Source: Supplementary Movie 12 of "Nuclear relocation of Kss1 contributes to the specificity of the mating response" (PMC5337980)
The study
The author films living budding yeast (Saccharomyces cerevisiae, W303 background) to follow where the MAP kinase Kss1 is in the cell when the mating pathway is stimulated with pheromone, in normal cells and in various mutants.

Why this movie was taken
It shows a double mutant (dig1∆ ste12∆) lacking the transcription factor Ste12 and its repressor Dig1. Three panels show the same field: left, brightfield; middle (cyan), a CFP-tagged histone (Hta2) marking the nuclei; right (yellow), Kss1 tagged with the YFP variant mCitrine, displayed at a fixed intensity range (100-400). Cells sit on the bottom of a concanavalin A-coated well at 30 °C, under a widefield microscope with a 40X objective. The mating pheromone α-factor (1 µM final) is added at time 0. The printed clock runs from -3 to +14 min over 18 frames, about 1 min apart. No scale bar is visible in the frames shown.

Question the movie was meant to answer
How is Kss1 distributed between nucleus and cytoplasm in cells without Dig1 and Ste12, and does this distribution change or stay the same after pheromone is added?

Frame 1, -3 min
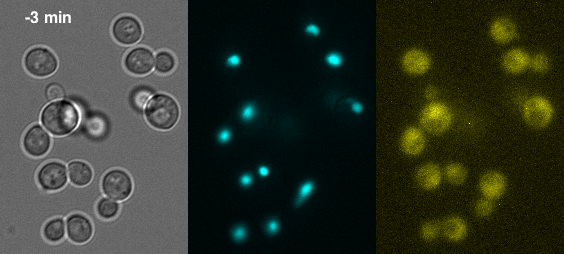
These budding yeast carry a mating pathway that normally runs from the α-factor receptor through a G protein and the scaffold Ste5 to a kinase cascade, Ste11 to Ste7 to the MAP kinases Fus3 and Kss1. Other work shows that Kss1 binds Ste12 and its repressor Dig1. Inactive Kss1 helps repress Ste12, whereas active Fus3 and Kss1 relieve the Dig1/Dig2 block so mating genes switch on [PMC12187013]. Such binding could hold Kss1 in the nucleus, and activation could release it. With both partners deleted, the experiment asks whether Kss1 still concentrates there and whether pheromone still moves it.

Three minutes before α-factor, Kss1-mCitrine spreads through each cell with only a modest excess over the Hta2-marked chromatin, typically about 1.5 times the surrounding cytoplasm. In the study's companion movie, resting normal cells reach about three times. Most of the nuclear pool is therefore missing, as expected without its anchors, although the large mother and the unbudded cell beside it keep a clear peak near twofold. Vacuoles, probably the dimmer patches, exclude the protein and so exaggerate the excess; some weak retention may remain.

The population appears to be dividing. One large-budded cell has chromatin stretched toward its bud, as in anaphase; two other pairs already hold two separate nuclei; and another has a single nucleus beside the bud neck, its bud still without one. Pheromone will therefore reach cells at different cell-cycle stages.

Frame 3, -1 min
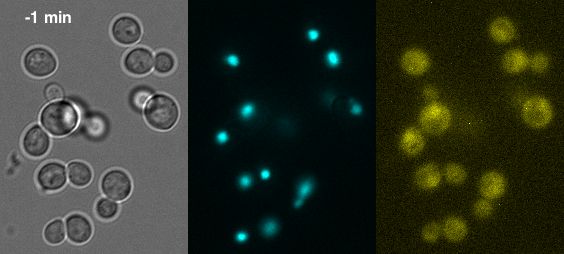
Kss1 keeps the same distribution over these two minutes while the cell cycle carries on. Its mCitrine signal still fills each cell with the same modest excess over the Hta2-marked chromatin, in dividing and unbudded cells alike. Because α-factor has not yet been added, this is the resting state against which any later movement can be judged.

The anaphase cell has advanced. Its stretched chromatin now narrows between a large mass in the mother and a smaller lobe that has entered the bud, and the two centres are about half as far apart again as at -3 min. The elongating spindle is probably pulling the sister chromosomes apart through the neck; budding yeast do this without breaking down the nuclear envelope, so the nucleus itself stretches with them. In one of the two pairs that already have a nucleus in each cell body, one nucleus sharpens while its partner blurs, more likely from movement in depth than from a change in chromatin compaction.

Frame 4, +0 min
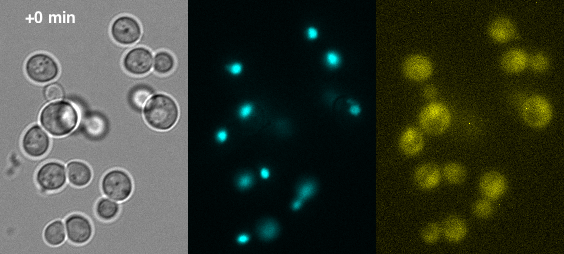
Pheromone arrives at this time point, but Kss1 has not visibly moved: its mCitrine signal still fills the cells, with the same modest excess over the Hta2-marked chromatin. That is uninformative for now, because α-factor must first mix through the well and bind its receptor Ste2. In other work, receptor binding and G-protein activation take seconds, and MAP kinase phosphorylation rises over the next minutes.

One unbudded cell has shifted by about a fifth of its diameter toward the large mother's small bud, carrying its nucleus and Kss1 with it. Budding yeast cannot crawl, and the neighbours barely moved, so this is probably a loosely attached cell pushed by liquid as α-factor was added, not growth toward a partner.

The anaphase cell continues dividing: its chromatin is now a clearer dumbbell, with a small lobe in the bud still joined to the larger mass by a thin bridge. Chromosome segregation is thus still incomplete as pheromone arrives.

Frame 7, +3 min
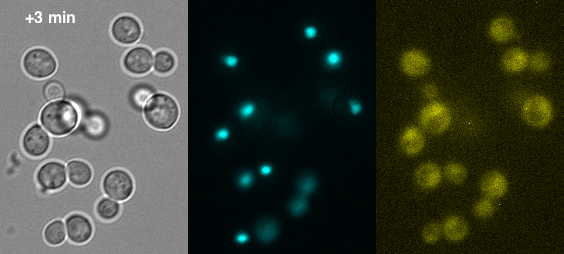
Three minutes of pheromone have not visibly redistributed Kss1: mCitrine still fills mothers, buds and unbudded cells, with the same modest excess over the Hta2-marked chromatin as before α-factor. In the companion movie of normal cells, the nuclear excess falls from about threefold to about twofold within these same minutes, so the usual release is absent here. If Dig1 and Ste12 normally hold Kss1 in the nucleus, this is expected, because little anchored pool remains to release. However, Kss1 location does not report its activity. Ste12 also works with Mcm1 on mating-type a-specific genes before pheromone [PMC12712937], a class that includes the receptor gene STE2, so signalling might be weakened here. Weak signalling alone would not empty the nucleus: in companion cells lacking Ste5, Kss1 stays strongly nuclear.

The anaphase cell has meanwhile pulled its chromatin into two similar, blurred masses, one in the mother and one in the bud; the thin bridge is no longer distinct. Segregation thus carried on through α-factor addition, as expected, since pheromone arrests yeast in G1 and cells already past Start finish dividing. Blur prevents judging whether the nucleus has fully split.

The unbudded cell has drifted back away from the small bud, supporting loose attachment rather than directed growth.

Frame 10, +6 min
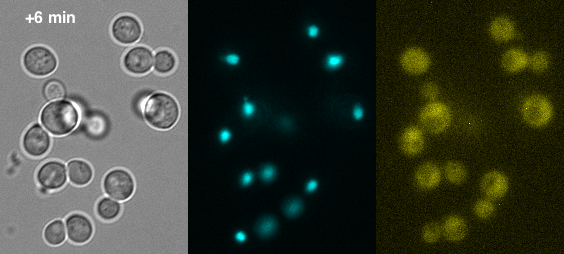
Six minutes into pheromone, Kss1 still fills mothers and buds with the same modest excess over the chromatin, strongest in the large mother and the unbudded cell beside it. Its overall level has slipped by roughly a tenth since -3 min, as in companion strains, so probably by bleaching rather than loss of protein. This is more informative than before: companion normal cells have already released much of their nuclear Kss1 by now. An unanchored pool would look like this, but the frame cannot show whether Kss1 is active here.

The anaphase cell now has two clearly separate chromatin masses with about equal histone signal, one just beyond the middle of the mother and one in the bud. Their centres kept moving apart steadily over these three minutes, as expected from an elongating spindle. The gap appeared within about a minute after +3 min, but the mother's mass also came into focus then, so the exact moment of splitting is uncertain.

The large mother with the small bud pushes a thin chromatin projection toward its neck, perhaps the start of nuclear entry into the bud, although only this frame shows it. In an older divided pair, the sharp and blurred nuclei have swapped, supporting movement in depth rather than compaction.

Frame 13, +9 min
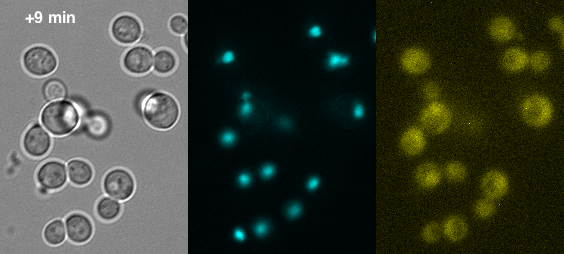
Two budded cells carry their nuclei into their buds nine minutes into pheromone. In the large mother, the chromatin projection seen at +6 min grows within a minute into a small round lobe, which by now lies in the bud, joined to the bigger mother mass by a thin bridge. This supports my tentative reading of nuclear entry. In the pair with a single nucleus beside the neck, the chromatin only now stretches a lobe toward and probably into the bud. Spindle elongation and pulling on astral microtubules probably drive both, though blur cannot distinguish early anaphase from nuclear insertion before chromosome separation. The earlier anaphase cell is still elongating, its two chromatin masses now a little over three times as far apart as at -3 min.

Such progress says little about pathway activity: pheromone blocks entry into a new cycle, not mitosis, and Ste12 loss should weaken even that G1 arrest.

Kss1 remains spread through mothers and buds, keeping its modest nuclear excess even in the remodelling nuclei: in the large mother it still peaks over the main chromatin mass. The lack of redistribution now extends through nine minutes.

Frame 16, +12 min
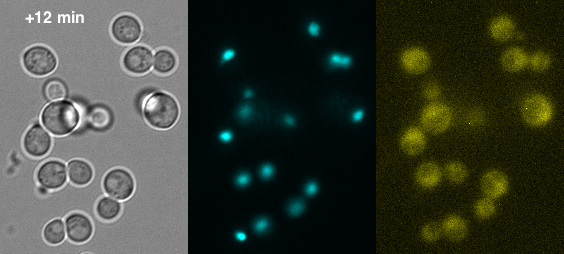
An earlier divider's two nuclei stop separating and spring back toward each other. The cell that was in anaphase before pheromone holds its chromatin masses at their widest until about +10 min; within the next minute both move toward the neck, shortening the distance by about a quarter, while mother and bud stay in place. This is probably the elongated spindle coming apart at mitotic exit, which normally follows anaphase [PMC5978319], so that cell would be finishing its cycle in pheromone. The movie has no spindle marker, and some of the change could be movement in depth.

Nuclear division continues elsewhere. In the large mother, the chromatin bridge fades and the masses move apart, but the bud holds only about a quarter of the histone signal, unlike the equal halves of the earlier anaphase cell. Anaphase and simple nuclear insertion both remain possible, and a thin link may be hidden. In the pair whose lobe was just reaching the neck, the chromatin becomes a more even dumbbell spanning it, confirming bud entry and fitting early anaphase.

Kss1 still shows no visible response: mCitrine fills mothers and buds with a modest nuclear excess. Companion normal cells respond within about three minutes, so a merely delayed redistribution is unlikely. The large mother's peak weakens as its chromatin blurs, so probably through focus. A loose budded cell drifts through and leaves, its Kss1 similarly spread.

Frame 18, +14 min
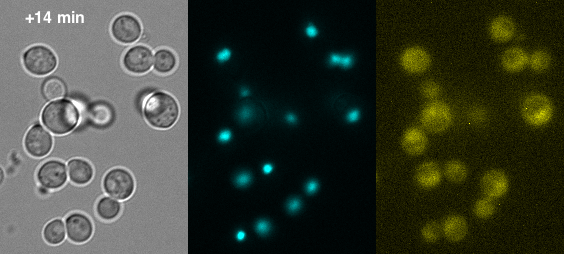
Kss1 ends the movie much as it began: at +14 min mCitrine still fills mothers, buds and unbudded cells, with a chromatin excess of about 1.5-fold, as before pheromone. In this double mutant, Kss1 is therefore largely diffuse at rest and stays so for fourteen minutes, its level down only by about a tenth. Companion cells lacking Dig1 alone or Ste12 alone keep about a twofold nuclear excess at rest, and normal cells about threefold. This fits Dig1 and Ste12 both contributing to the nuclear anchor, each partly covering for the other. Dig2, still present, does not restore it, though it might hold the small remainder. Steady location cannot exclude weak signalling or balanced exchange across the nuclear envelope.

The later-dividing pair continues segregation slowly: its two chromatin lobes become more equal and slightly farther apart across the neck, still joined. The large mother and its small bud keep their two masses with little further separation, the bud's still far the smaller. The earlier anaphase cell's nuclei stay at their shortened distance, so the recoil was not a flicker. In an older pair, the daughter's nucleus sharpens abruptly, again probably through movement in depth.

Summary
In normal yeast, α-factor acts through Ste2, a G protein and Ste5 to activate Fus3 and Kss1. Kss1 also binds Ste12 and Dig1, which could hold it in the nucleus. Here both partners are missing. Kss1-mCitrine filled mothers, buds and unbudded cells at -3 min, with only a modest excess over the Hta2-marked chromatin, typically about 1.5-fold. It stayed that way after α-factor arrived at 0 min, through +14 min, while the overall level fell by about a tenth, probably from bleaching.

The cell cycle kept moving. One cell, already stretching its chromatin at -3 min, had a bridged dumbbell at 0 min and two separate masses by +6 min. They were farthest apart at about +9 min, then sprang back by about a quarter between +10 and +11 min, probably as the spindle came apart. The large mother pushed chromatin toward its bud at +6 min, had a lobe inside it by +9 min, and ended with two blurred masses. Another pair sent chromatin into its bud at about +9 min and held an even, still-joined dumbbell at +14 min. This fits pheromone arresting cells in G1 rather than stopping mitosis.

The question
Without Dig1 and Ste12, Kss1 is spread through nucleus and cytoplasm with a small nuclear excess, and pheromone does not visibly change this. In the study's companion movies, normal cells start near threefold and fall to about twofold within some three minutes of pheromone; cells lacking Dig1 or Ste12 alone start near twofold; cells lacking Ste5 stay near threefold. The double mutant thus lacks most of the resting nuclear pool and shows no release. This supports Dig1 and Ste12 jointly anchoring Kss1. Weak signalling alone would not explain the low starting level, because cells without Ste5 keep Kss1 nuclear. The answer is only partial on finer changes: few cells, noise, vacuoles and widefield blur could hide a small shift, and the residual excess may be weak retention, perhaps by Dig2, or simply vacuole-free nuclear volume. Location also cannot show whether Kss1 is active; an activity reporter is needed.

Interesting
The large mother sends chromatin into a bud much smaller than itself, and the bud's mass carries only about a quarter of the histone signal, whereas the earlier anaphase cell split its signal about equally. It may be inserting part of its nucleus before full separation, or depth may distort the ratio. Confidence is low to moderate; z-stacks with a spindle marker and integrated histone signal would test it.

That same bud becomes about a fifth wider between -3 and +14 min, suggesting that bud growth continues in pheromone. A focus change could contribute, so confidence is moderate. Measuring volumes in z-stacks, with and without α-factor and beside normal cells, would test it.

The loosely held unbudded cell's chromatin trails a faint tail that swings round from about 0 to +12 min; by +14 min the nucleus is clearly elongated and has crossed to the other side of its cell. The tail may be a loop of the ribosomal DNA, and microtubules may be pulling the nucleus, or the cell may have rotated. Confidence is low; imaging the nucleolus and tubulin in firmly attached cells, with a mock addition, would separate these.

